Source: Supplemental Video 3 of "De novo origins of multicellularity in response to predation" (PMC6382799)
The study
The authors kept outcrossed populations of the unicellular green alga Chlamydomonas reinhardtii for 50 weekly transfers with the filter-feeding ciliate Paramecium tetraurelia (populations B1-B5) or without it (K1-K3), then isolated single strains and compared their life cycles.

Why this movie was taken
It is one of a set of time-lapses, covering each focal strain, used to describe how the strains grow and reproduce. From the text, this one should be strain B5-06, an isolate from predator-exposed population B5; the caption and frames do not name the strain. Cells grow in liquid TAP medium in a well of a 96-well plate, viewed near the bottom centre at 200x. The paper describes no predator being added to these wells. Single panel, transmitted light, colour; no stain is described for these time-lapses, and the green objects are the algae. The methods give one image every 30 min for 72 h, but the file has only 91 frames (about 82 distinct), so its exact interval and duration are unsure. No clock or scale bar is visible.

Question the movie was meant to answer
How do cells of this strain grow, divide and release offspring, and what form do the offspring take?

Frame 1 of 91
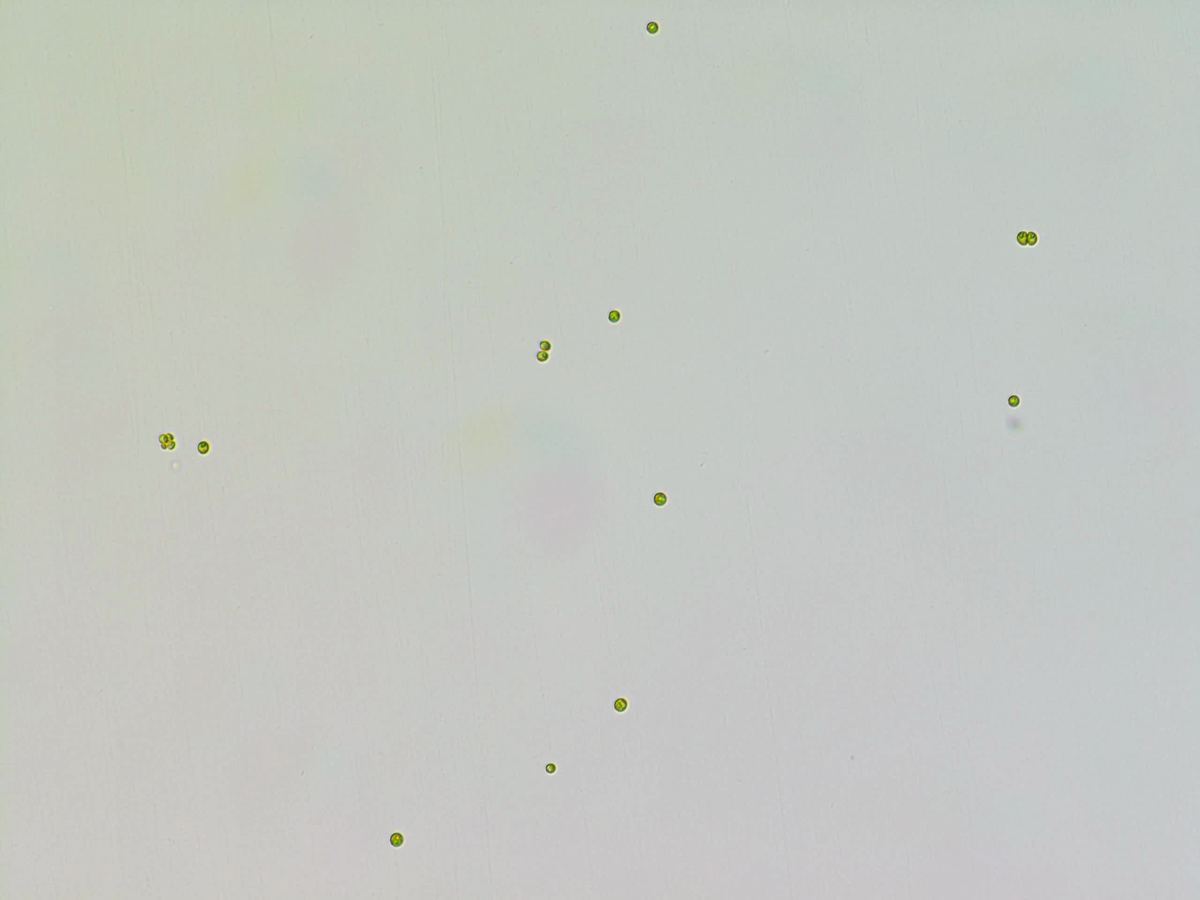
These Chlamydomonas cells have settled sparsely on the well floor and are mostly solitary, a low-density start from which each lineage can be followed. Each cell normally carries one large cup-shaped chloroplast, whose chlorophyll provides the contrast here, and a glycoprotein wall; motile cells also bear two flagella, too fine to resolve at this magnification. In TAP, acetate supports growth alongside photosynthesis. In other strains, a cell grows severalfold, resorbs its flagella, then divides rapidly n times inside the mother wall (multiple fission), making 2^n daughters. Hatching enzyme then digests that wall and single swimmers escape. If the wall persists or daughters stay in shared matrix, the same divisions build a cluster, which a filter feeder would find harder to swallow.

The movie tests which route this isolate, probably from a predator-exposed population, takes with no predator described in the well. Eight cells are single and differ in size, so they are probably at different points in growth. Two pairs and one compact group of about four, beside a single cell, could be unreleased daughters or small clusters carried over from the inoculum; chance contact could also explain the pairs. One still image cannot separate these, nor show whether the single cells can swim.

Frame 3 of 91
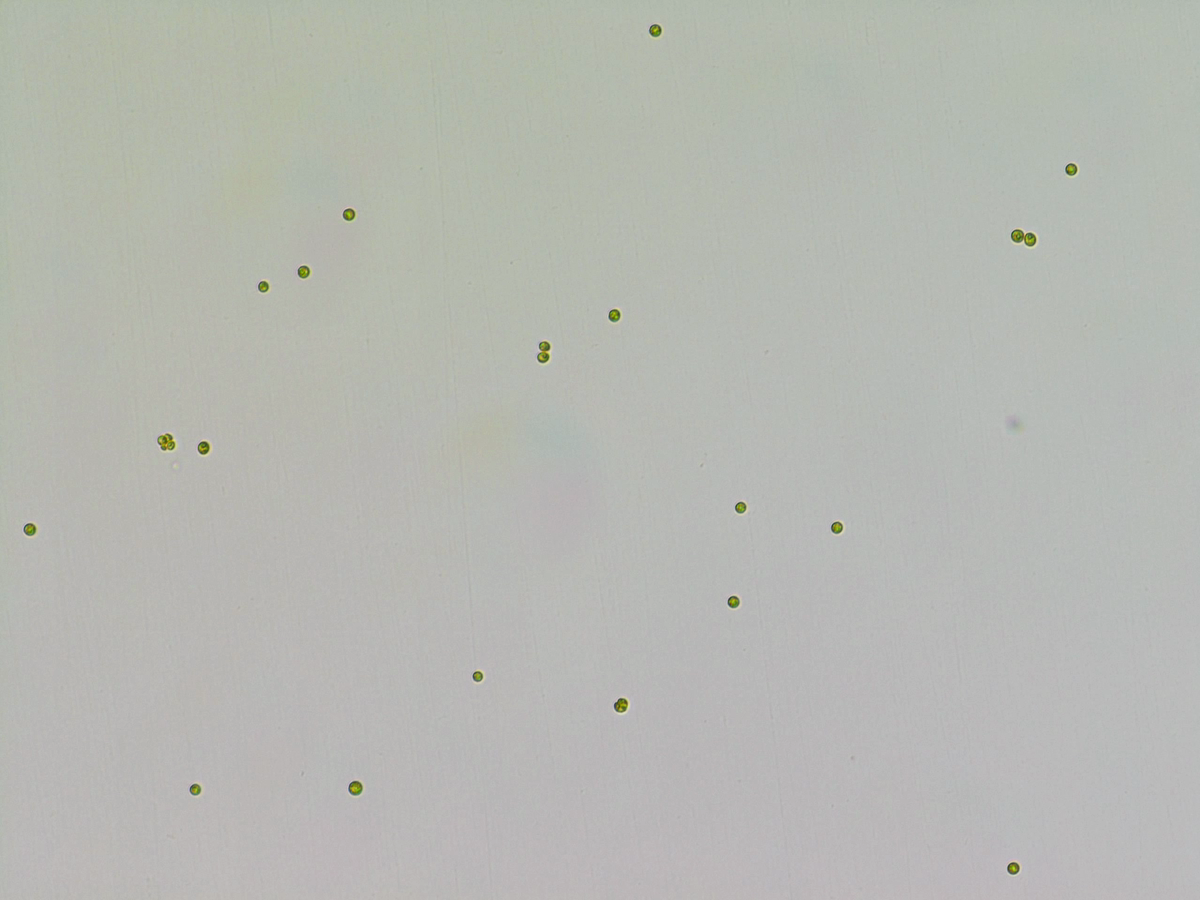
Some of these cells are probably swimming or gliding, while others stay attached or inactive. Several singles vanish from their places and others appear in open space, while the group of four, its neighbour, the central pair and two other singles barely move. Drift of the plate or bulk flow would probably have carried all of them, although a gentle current could still move only the loosely settled cells. Singles rise from eight to about fifteen. The cells that stay put could not have supplied that many by division, so most newcomers probably swam or sank in from the medium.

The large stationary cell toward the lower centre, round until now, has become lobed without moving. It has probably begun cleaving inside its mother wall, though a second cell landing on it could look similar.

The cells of the right-hand pair have shifted slightly apart, so their link is loose, whereas the group of four holds together, as expected if a wall or matrix joins it.

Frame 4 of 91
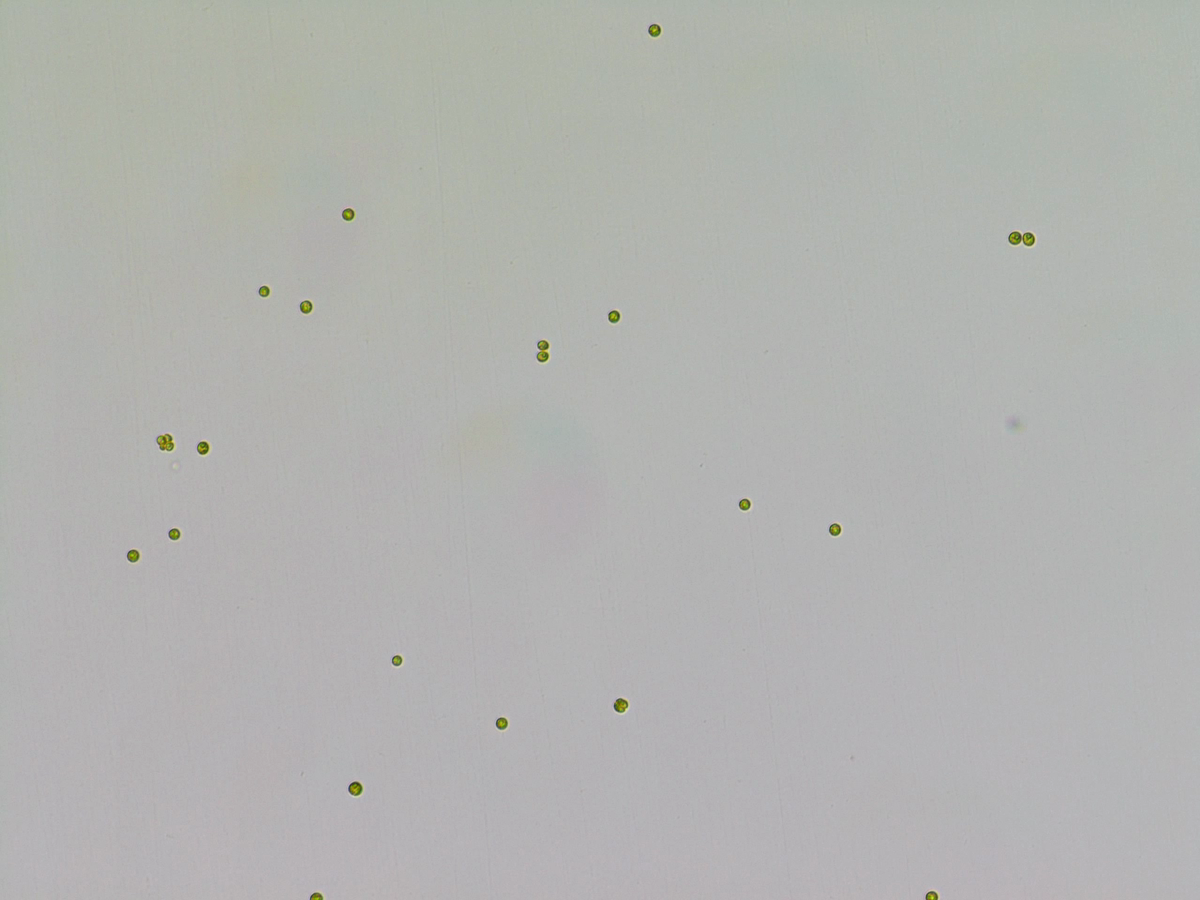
Motile or loosely settled cells keep trading places with the medium above, while the anchored ones stay put. About six singles leave their spots and about six appear elsewhere, leaving the total near fifteen. This steady count fits exchange with the medium or movement across the floor rather than a burst of hatching. Several others, including the large single toward the lower left, barely move, so a current carrying everything is unlikely, though a weak one moving only unattached cells remains possible.

The lobed cell toward the lower centre stays in place and now looks more compact but still notched. That fits daughters held inside a mother wall, possibly turned to a new angle, and no daughters are seen leaving it.

The right-hand pair has pivoted slightly but remains side by side, so its earlier separation was too small to show that the link is loose. The central pair and group of four also persist, with no clear growth yet.

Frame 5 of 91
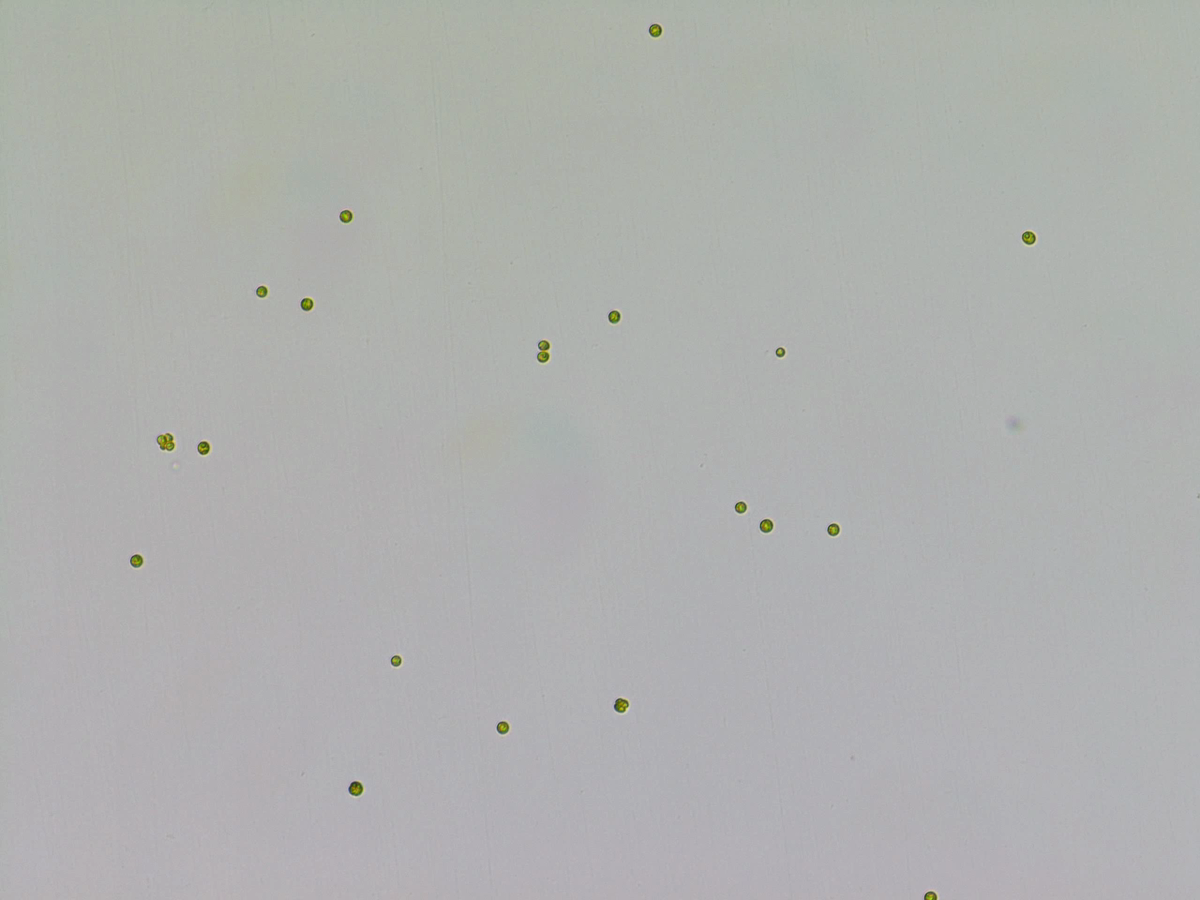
The lobed cell toward the lower centre is probably completing a second round of cleavage. It stays in place and now shows about four lobes packed into nearly the same outline, where about three could be made out before. Four daughters inside a mother wall would look like this, as two fast divisions with little growth between them should add cells without adding volume. The cluster may simply have turned to expose a lobe already there. No daughter has been released.

The right-hand pair has come apart: one cell stays and its partner is gone, so those two were only loosely touching. The central pair and the group of four still hold together.

Exchange with the medium has slowed, with two other singles leaving and two arriving, while most cells stay put. One arrival is distinctly small, possibly a recently released daughter, but no cell in view is seen hatching, so it probably came from elsewhere.

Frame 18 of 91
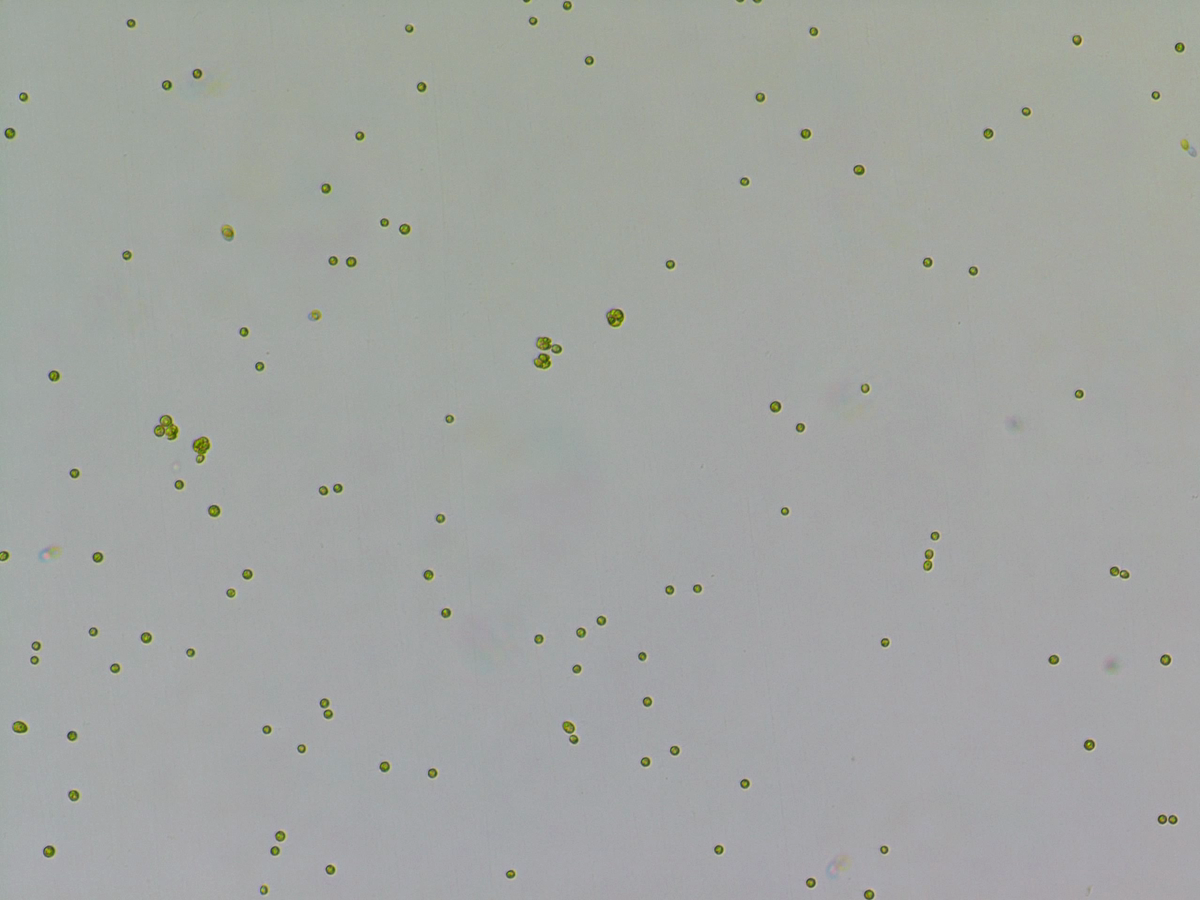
The population has passed through a round of growth and multiple fission, and most offspring seem to be small, free single cells. Settled cells first enlarged about two- to threefold in volume. Small cells then filled the field in a short burst, from about 25 cells to about 140, and numbers slipped to around 115. The first arrived while most enlarged cells were still intact, so many probably hatched elsewhere and swam in. Smeared, doubled images of some cells suggest swimming during exposure.

The cell left from the right-hand pair shows the route best: it grew as a single, cleaved into a compact many-lobed cluster, opened out, and one step later was gone, as expected of hatching. The lower-centre cluster behaved differently. Its roughly four daughters stayed together and enlarged in place before giving way to a loose handful of small cells, so separation there came well after cleavage.

Late dividers remain: the group of four's neighbour swelled, cleaved and is now a multi-lobed cluster; the single beside the central pair and both pair members are also lobed. Members of the four grew while staying joined, and some now look lobed. Whether these release singles or keep their daughters together is unresolved.

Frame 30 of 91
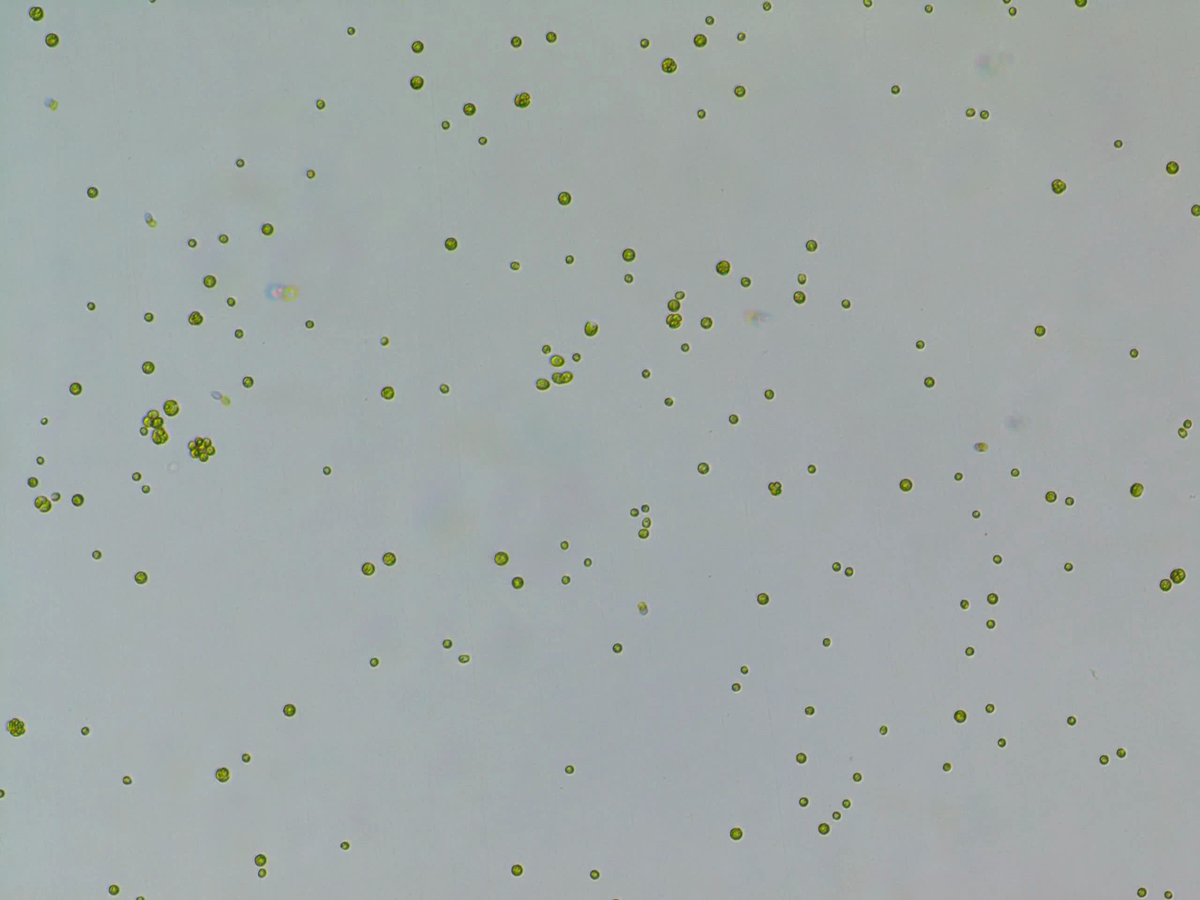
A second, less synchronous round of growth and multiple fission is under way, and daughters either leave as singles or stay on through their own growth. Most single cells enlarged first while their numbers fluctuated. Small cells then reappeared, bringing the count from about 90 to roughly 180 by the end, alongside large and lobed cells still dividing. Release of free singles therefore probably remains common, although some small cells must have swum in.

The group of four's neighbour kept its daughters: its lobes resolved into a rosette of about eight cells that enlarged together without dispersing. Retention well into daughter growth argues against a brief pause before hatching, and suggests an undigested wall or shared matrix, neither of which is visible here. Members of the four also grew and cleaved while staying close. The central pair did something similar but looser: each member cleaved into about four, the daughters held together for several steps while enlarging, then slid into a chain, and about four enlarged cells still sit at the site.

At the lower-left edge, a large cell held its place, swelled, then cleaved late into a compact cluster whose fate is open. The lobed single beside the central pair vanished early, by hatching or departure.

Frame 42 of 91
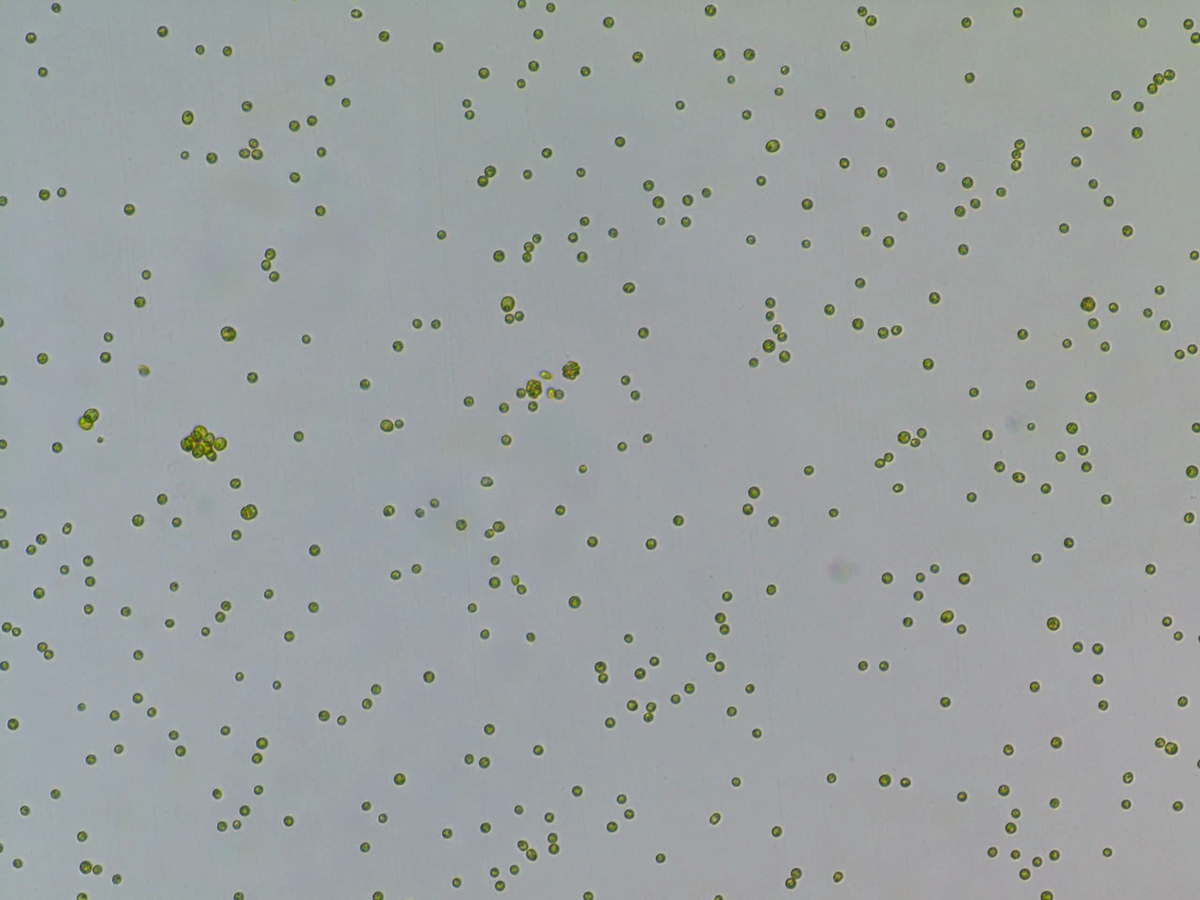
A larger wave of multiple fission has run its course, and its offspring are again mostly free single cells. The count more than doubled in a short burst, from about 180 to a peak near 470, while many large cells were still intact, so swimmers hatched elsewhere must have contributed. Numbers then settled near 400 as the large and lobed singles became scarce. The new cells are now more uniform and slightly bigger, probably daughters in early growth.

The lower-left cluster stayed whole until the burst, then vanished, leaving a few small cells nearby. It probably hatched, though departure is possible. The group of four also broke up: members drifted apart, and one became a compact cluster that later disappeared, so its long cohesion was not permanent.

The rosette did not disperse. It became bulkier and irregular, with at least ten cells now discernible, so retention outlasted this wave; internal division or attached newcomers could explain the gain. Large cells left near the central pair's site, probably its retained daughters, stayed close together, enlarged and cleaved there. Two of them are now compact clusters whose fate is open.

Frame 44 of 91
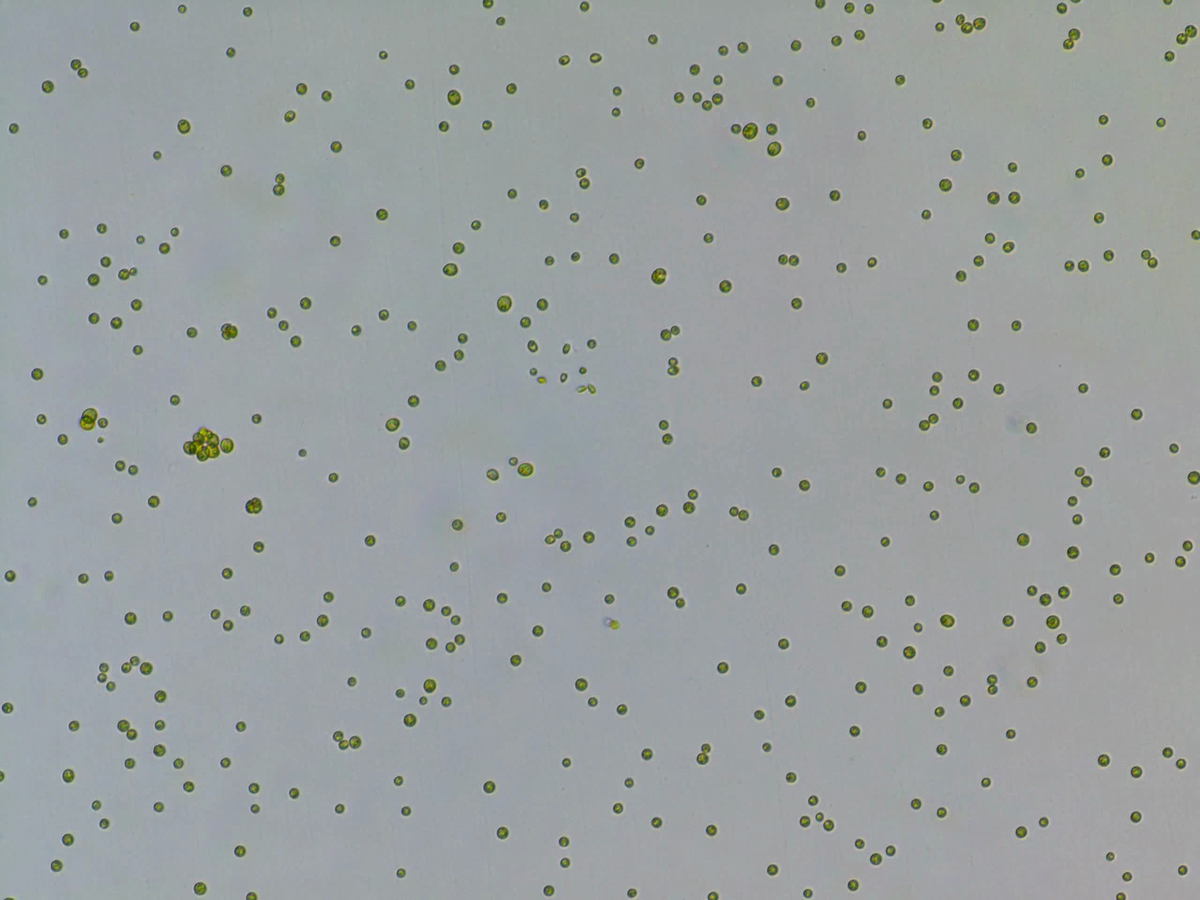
Two late-dividing mother cells have probably hatched, giving the clearest release of single daughters so far. The compact central clusters first loosened, with individual cells bulging apart, then both vanished and about nine small cells lay scattered around their sites. Enzymatic loss of the mother wall would explain this order, though the wall is not visible and some daughters may already have swum off. A few of the scattered cells are pale or narrow, perhaps in poor condition or lying on edge.

Other stragglers are still cleaving. The large single above the rosette was round, then became lobed in place, and the one below it went from a single furrow to about four lobes. Both remain unhatched.

The rosette keeps its cells together around a small central gap. It lost a small peripheral cell and now shows about eight or nine, so part of the gain I reported was probably a loosely attached visitor. Most free singles have changed places again, consistent with continued motility.

